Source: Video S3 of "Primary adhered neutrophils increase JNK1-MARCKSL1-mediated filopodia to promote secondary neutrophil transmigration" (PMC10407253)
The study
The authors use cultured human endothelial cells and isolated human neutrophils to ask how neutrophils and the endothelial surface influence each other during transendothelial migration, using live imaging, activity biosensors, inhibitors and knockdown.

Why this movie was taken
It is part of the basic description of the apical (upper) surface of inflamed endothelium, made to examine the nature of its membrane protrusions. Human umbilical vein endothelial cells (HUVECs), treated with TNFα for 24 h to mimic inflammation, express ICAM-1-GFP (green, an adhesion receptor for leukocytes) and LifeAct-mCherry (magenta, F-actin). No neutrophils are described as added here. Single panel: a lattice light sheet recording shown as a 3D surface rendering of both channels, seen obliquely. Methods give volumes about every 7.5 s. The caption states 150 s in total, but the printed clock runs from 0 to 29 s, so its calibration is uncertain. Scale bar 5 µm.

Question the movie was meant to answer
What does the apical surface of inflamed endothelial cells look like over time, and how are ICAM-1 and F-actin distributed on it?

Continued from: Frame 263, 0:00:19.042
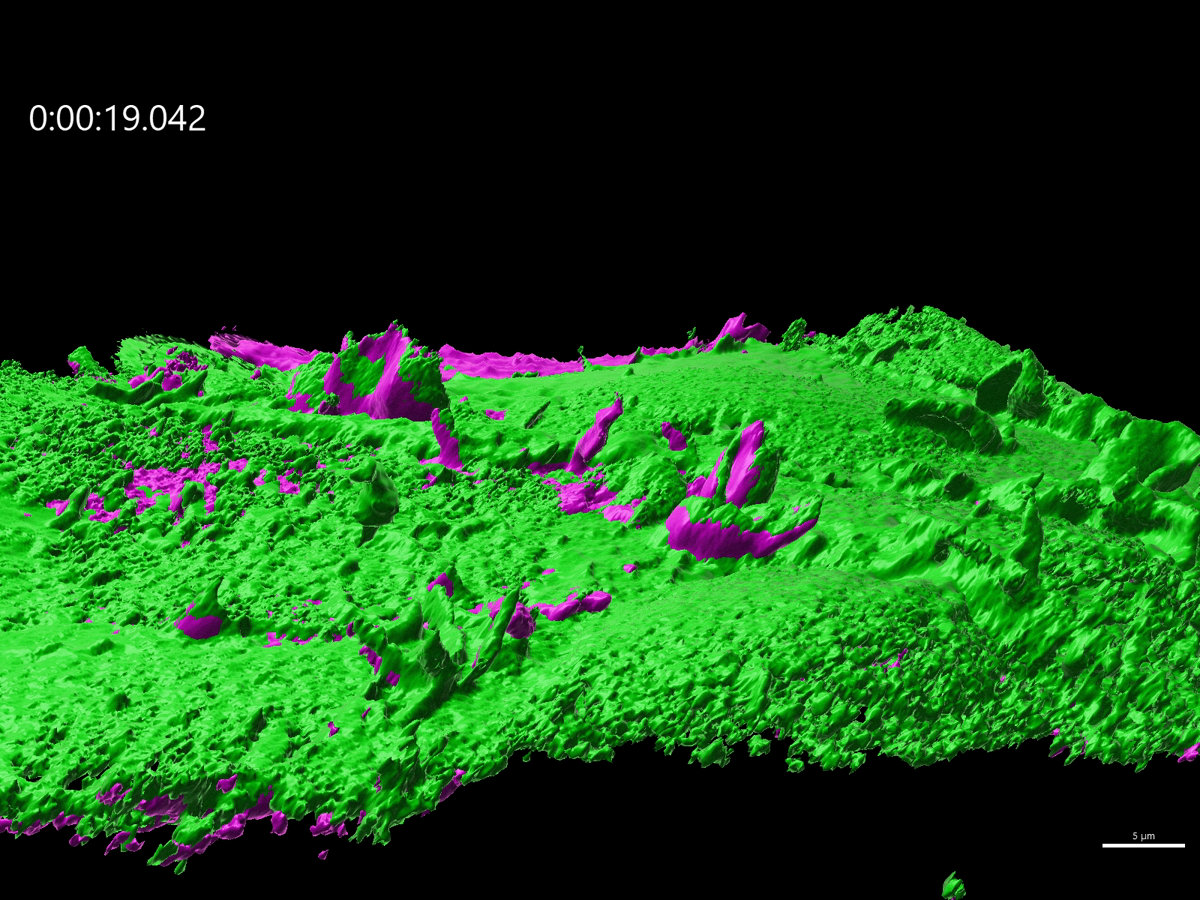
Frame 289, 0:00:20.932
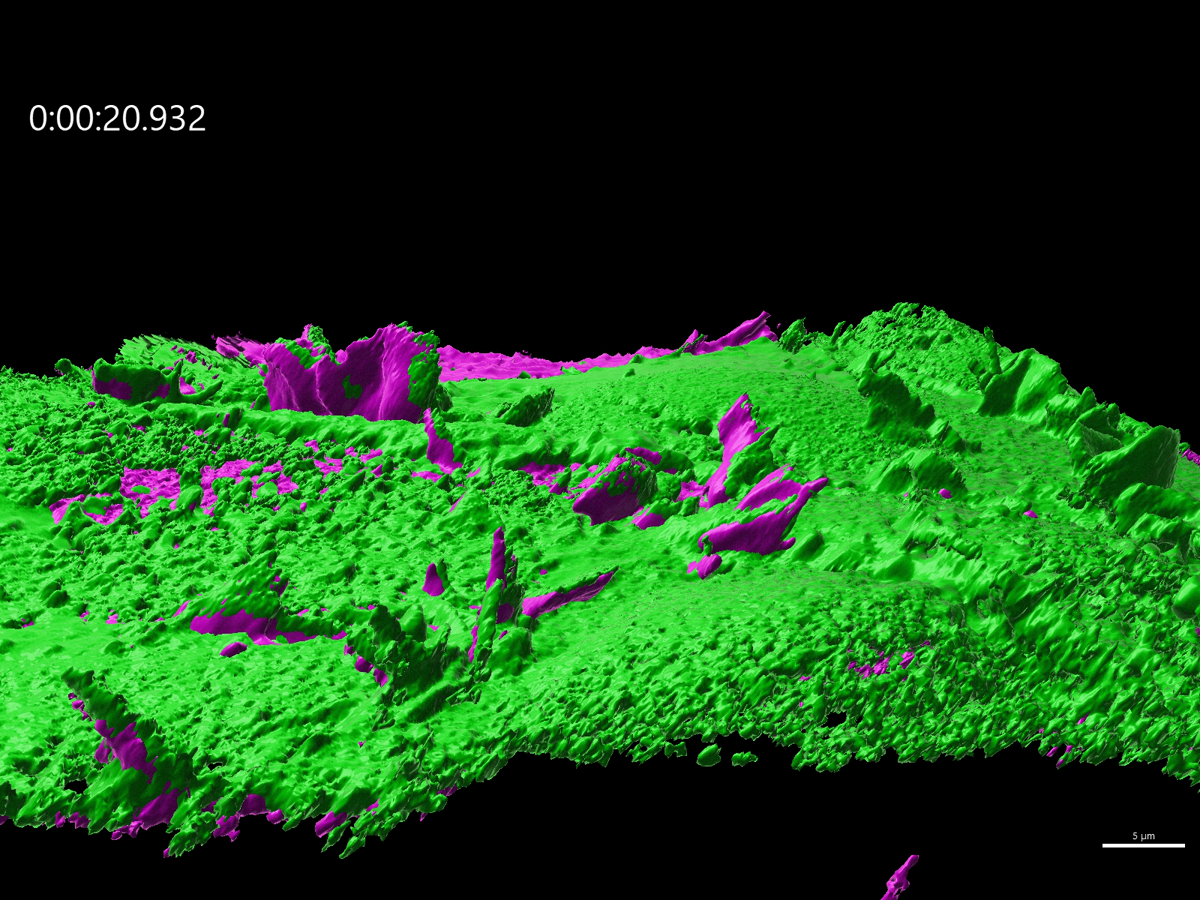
The endothelium replaces curved ruffles with straighter, pointed protrusions at its active sites within one volume step (about 7.5 s if the stated interval applies). On the cell body's flank, the open crescent becomes splayed LifeAct-rich blades and loses most of its ICAM-1-coated top. It has come apart rather than visibly closed, so macropinocytic uptake remains unsupported, while a hooded fold carrying both markers rises beside it.

In the foreground, the blade cluster sinks to a low, crumpled fold next to a tall, straight finger with LifeAct at its tip. LifeAct fragments nearby are replaced by a long, tapering spike, consistent with filaments being bundled, though regrowth or uncovering would look similar.

The front edge raises a broad sheet again, with LifeAct-rich patches and ICAM-1-coated margins, so its earlier loss did not end activity in that region. At the rear, the long-lived sheet widens and becomes more LifeAct-rich, its vertical creases perhaps marking actin ribs. A neighbouring short LifeAct finger persists, again showing unequal lifetimes.

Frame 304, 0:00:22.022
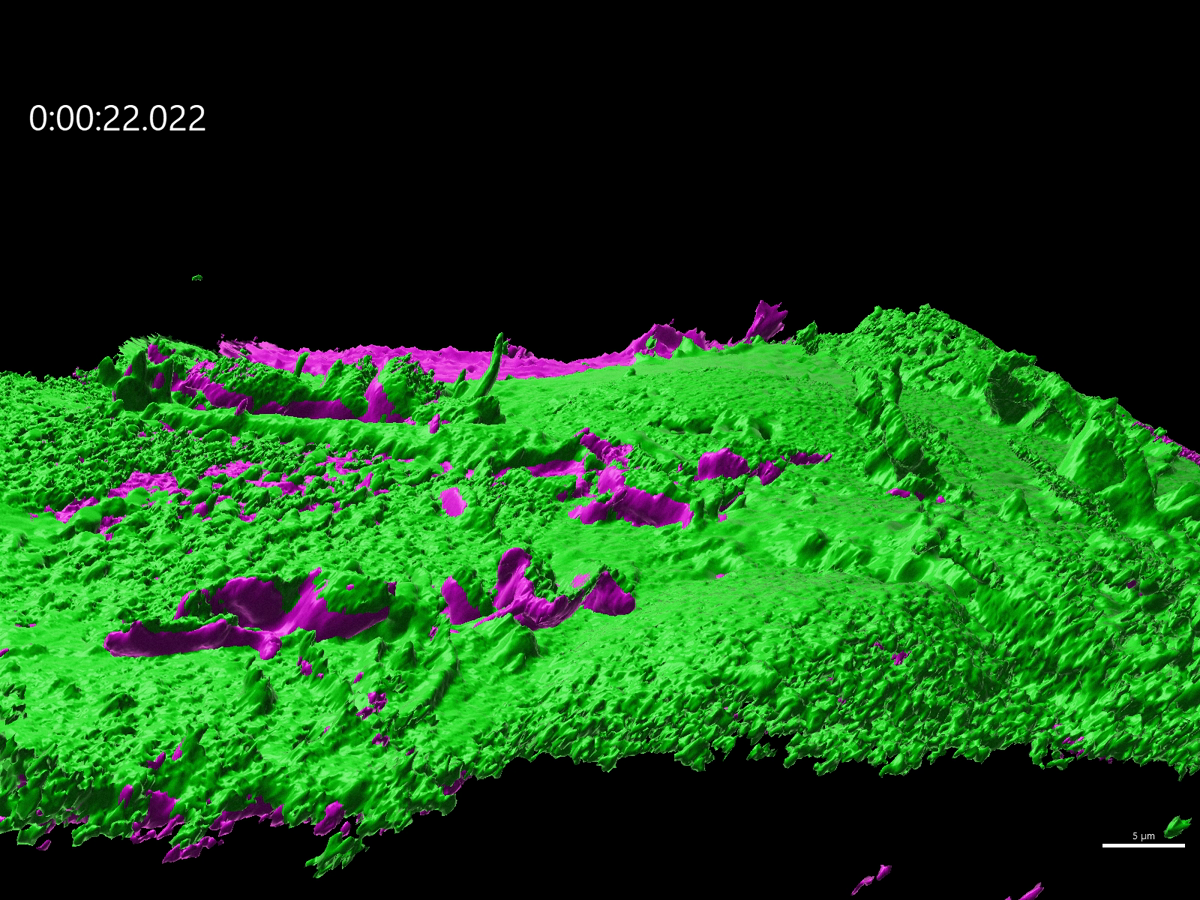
The endothelium begins to raise F-actin-rich ruffles at its foreground site while its long-lived rear ruffle finally falls, over two volume steps (about 10–15 s). A low fold there opens into forked blades and then a wide LifeAct-rich trough, which remains open with no visible uptake. Rendered alone, LifeAct now fills most of this foreground relief, whereas earlier sheets in this area showed almost none. Actin assembly has probably strengthened there, or a LifeAct-expressing cell edge has extended into the area. Nearby, the LifeAct spike gives way to a broad, creased sheet and then to stout, curled lobes, while the straight finger shortens and disappears.

The rear sheet first separates into tall LifeAct-rich blades with ICAM-1-coated membrane between them, then falls within one step to a low wall carrying both markers. Even this durable sheet therefore ends abruptly, probably once its actin support is lost or it folds over. A slender, ICAM-1-coated finger now stands beside the remnant.

On the cell body's flank, the splayed blades become a scalloped LifeAct sheet that sinks to low pieces. The front-edge sheet also subsides, so several ruffles end this interval low, though foreground assembly continues.

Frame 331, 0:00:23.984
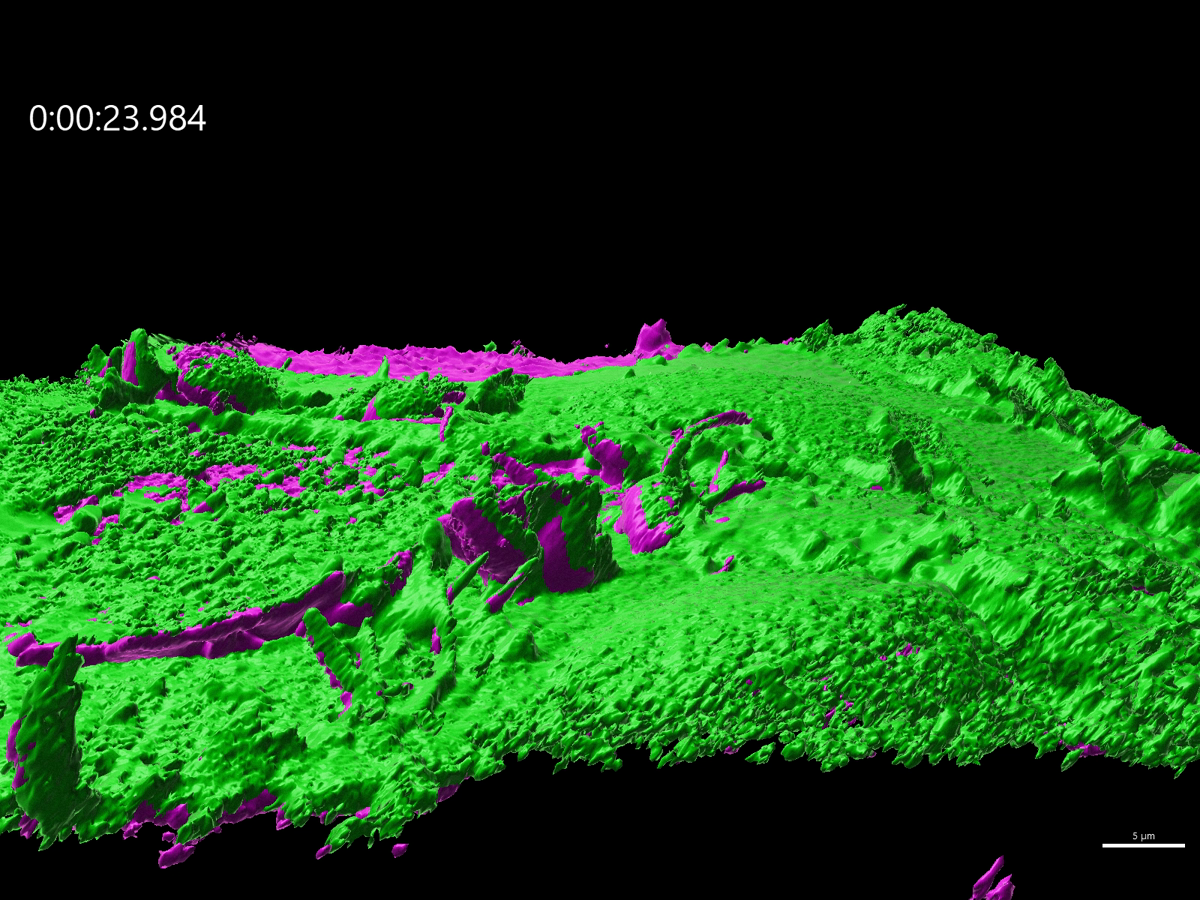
The endothelium raises new sheets at its foreground sites within one volume step (about 7.5 s if the stated interval applies), so the low state I described was brief. The stout, curled lobes are replaced, slightly nearer the cell body's flank, by two tall, upright sheets. Each shows LifeAct on its face, and the larger has broad ICAM-1-coated margins, again fitting actin inside an ICAM-1-bearing protrusion. Oblique fingers stand at their base.

The wide LifeAct-rich trough becomes a long, narrow, low ridge. Its walls may have flattened or come together. This is the change closest to cup closure so far, but no vesicle is visible, so uptake remains a guess. Near the front edge, a tall ICAM-1-coated blade with LifeAct along one side stands up.

On the flank, the low LifeAct pieces give way to thin, partly arched rods beside a crumpled LifeAct sheet, perhaps bent bundles or the rim of a new fold. The rear wall breaks into smaller pieces and its slender finger disappears, while stout fingers rise at one end.

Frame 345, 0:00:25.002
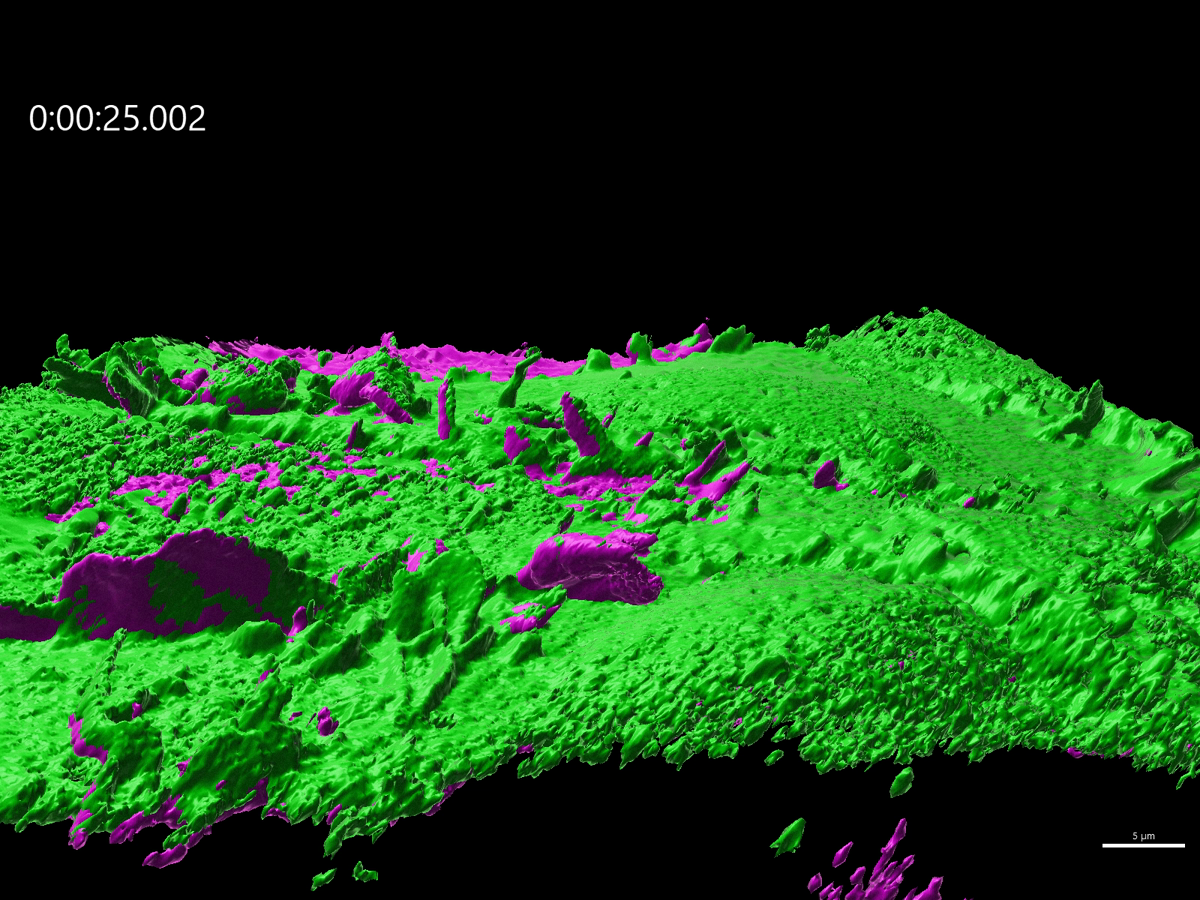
The endothelium raises its largest ruffle so far from the low ridge left by the LifeAct-rich trough, and holds it up through a second volume step (about 10–15 s in all). It stands more than 20 µm long and roughly 6–7 µm tall by the scale bar, perspective aside. That regrowth weakens my suggestion that the trough was closing as a cup; the ridge now looks more like the base of a sheet, probably re-extended by branched actin assembly along its line. The sheet first stands with a jagged, LifeAct-rich edge, then becomes more rounded as ICAM-1 patches appear across its face. Rendered separately, both markers span the sheet, so one protrusion carries both.

Next to the flank, the two upright sheets become a tall, cleft, LifeAct-rich one, which then drops to a thick, curled lobe, probably by folding over. Broad ICAM-1-coated sheets rise between the two sites, so neighbours remain out of step.

On the flank, arched rods and the crumpled sheet give way to patches and then stout LifeAct fingers. The front-edge blade gives way to long, curved folds, then a broad, crumpled ruffle.

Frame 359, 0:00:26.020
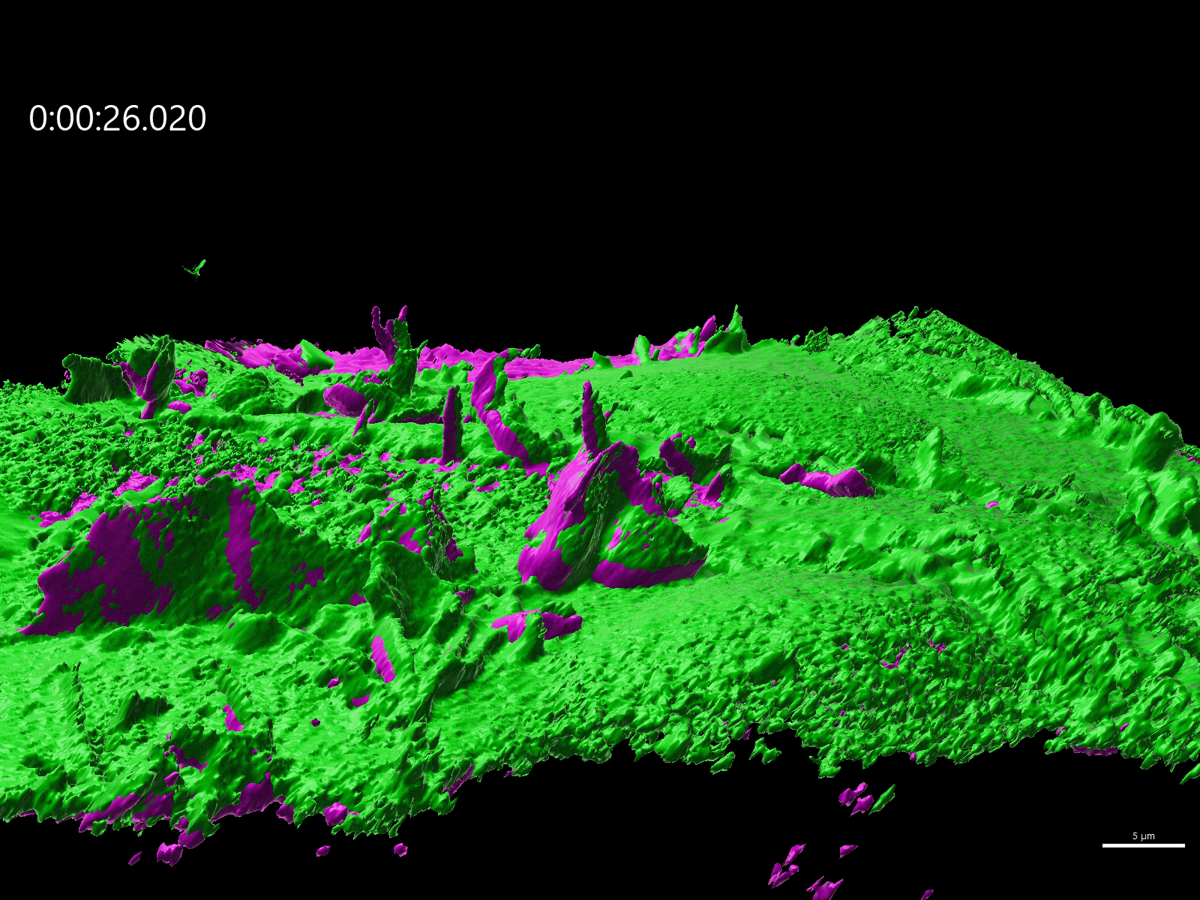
The endothelium re-erects the collapsed ruffle beside the cell body's flank within one volume step (about 7.5 s if the stated interval applies). The thick, curled lobe becomes a tall, tent-like fold with curved LifeAct-rich ridges framing an ICAM-1-coated face. The site evidently stayed primed, probably with actin ribs lifting the membrane between them, though unfolding could contribute. Its partly enclosed hollow stays open, with no visible uptake.

The neighbouring broad ruffle persists through a third volume, now more peaked. ICAM-1 covers more of its face, leaving a LifeAct-rich end and one upright LifeAct stripe, perhaps a rib. Such continuity while its surface marker shifts again fits one sheet carrying both. Between these sites, the ICAM-1-coated sheets sink to crumpled folds, and the front-edge ruffle also drops.

On the flank, most stout LifeAct fingers give way to a long, curved strip and a thin needle, yet one upright finger persists. Farther back, an ICAM-1-coated stalk with forked LifeAct tips stands up.

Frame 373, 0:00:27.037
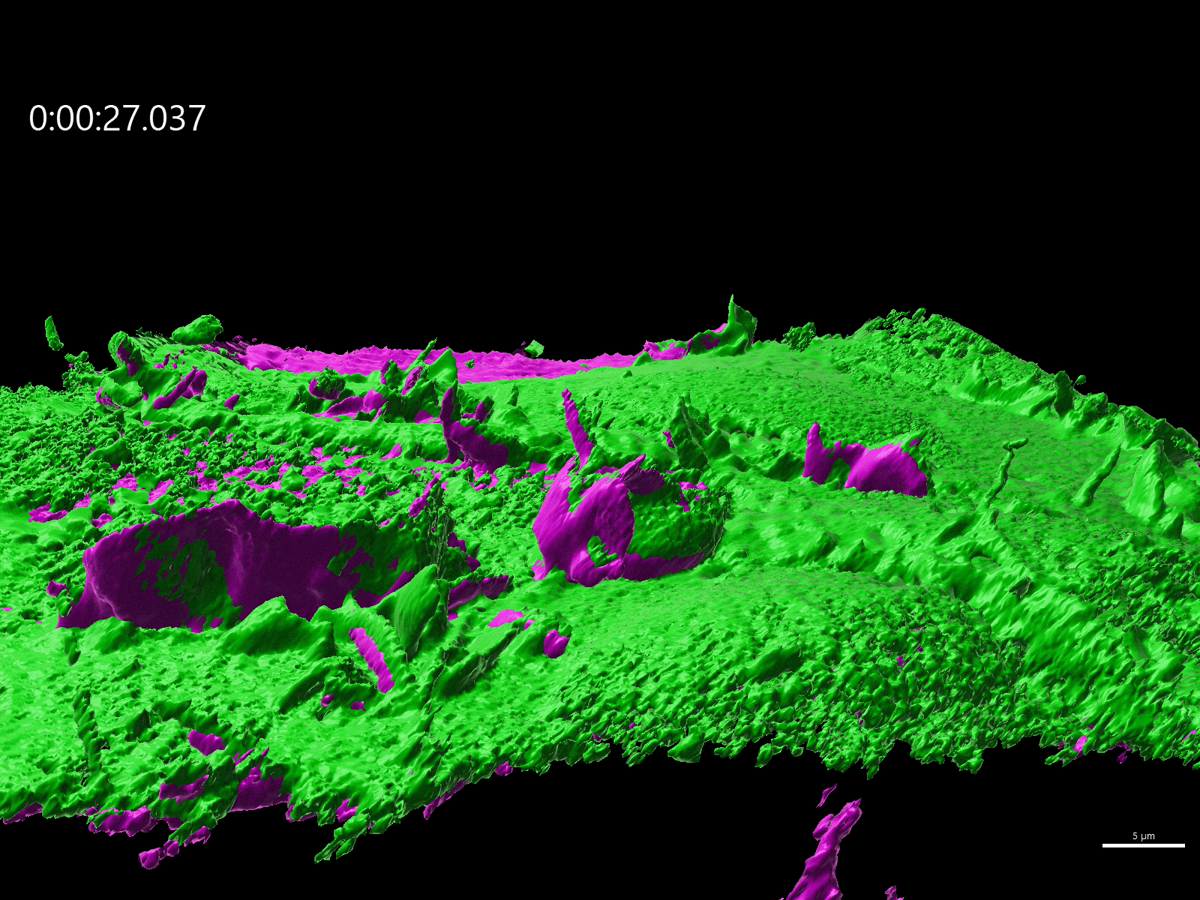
The endothelium sustains its broad foreground ruffle through a fourth volume, even as most neighbouring protrusions are rebuilt within this one step (about 5–7.5 s). LifeAct now dominates its face, leaving scattered ICAM-1 patches. That reverses the ICAM-1 spread in my last note, so the marker shift is not a one-way maturation. Rendered separately, ICAM-1 and LifeAct each form a nearly continuous sheet in both volumes. ICAM-1 has not left the ruffle, and small changes between two closely apposed signals decide which one shows. LifeAct is outermost over more of the apical surface than at any earlier time, about 16% compared with 3–4% at the start, mainly because of this ruffle and those on the flank.

Beside the cell body's flank, the tent-like fold opens into a bowl, with lobed LifeAct-rich walls around an ICAM-1-coated hollow. It again resembles a macropinocytic cup, but a gap in its wall and its open top argue against closure so far. An upright LifeAct finger persists behind it, tilted.

Higher on the cell body, a low LifeAct strip is replaced by a taller, peaked ruffle, while slender ICAM-1-coated fingers appear beyond it. The flank's curved strip and the needle beside it give way to a bent LifeAct piece, and the fork-tipped stalk is lost.

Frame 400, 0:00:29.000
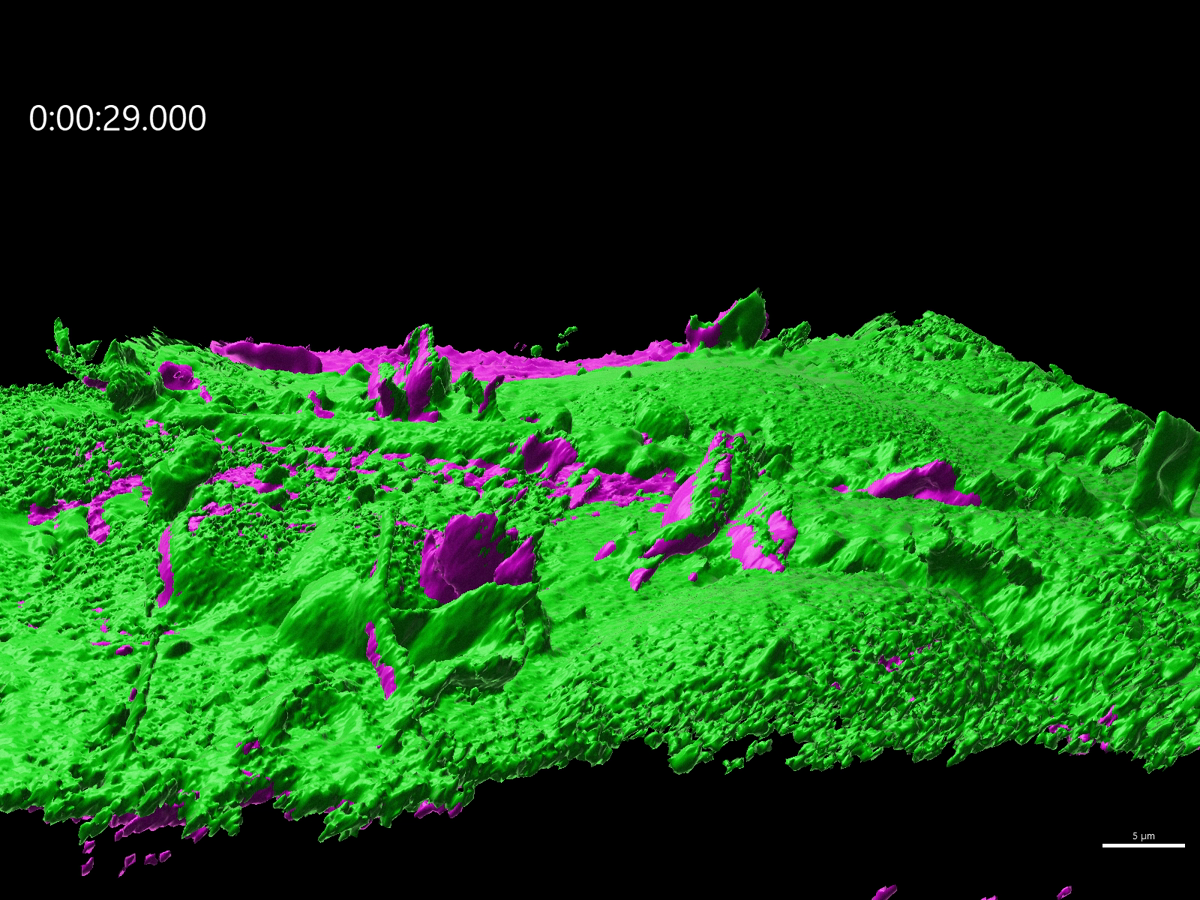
The endothelium brings down its longest-lasting foreground ruffle abruptly, then begins rebuilding nearby, over two volume steps (about 10–15 s). The first step leaves a low, ICAM-1-coated mound with an upright LifeAct piece at one end; in the second, a rounded LifeAct-rich sheet rises near the other end. The tall sheet disappears from both channels rendered alone, so it truly fell rather than being covered, through failed actin support or folding-over. The exposed LifeAct share halves with it, from about 16% to 8–9% of the surface. A LifeAct rod in front survives both steps, though thinner, so some bundles outlast the sheets beside them.

Beside the flank, the bowl's walls first drop to a low, U-shaped LifeAct rim, then give way to a tall, oblique fold carrying both markers. It opened and was rebuilt rather than visibly closing, so macropinocytosis remains unsupported. The peaked ruffle higher up flattens, while a broad ICAM-1-coated sheet rises on the far slope.

Across the movie, then, the cell body and actin band endure while protrusions turn over. F-actin-rich ruffles grew larger toward the end before this collapse, and ICAM-1 was repeatedly repositioned without visible neutrophil contact. How this affects neutrophil capture is untested here.

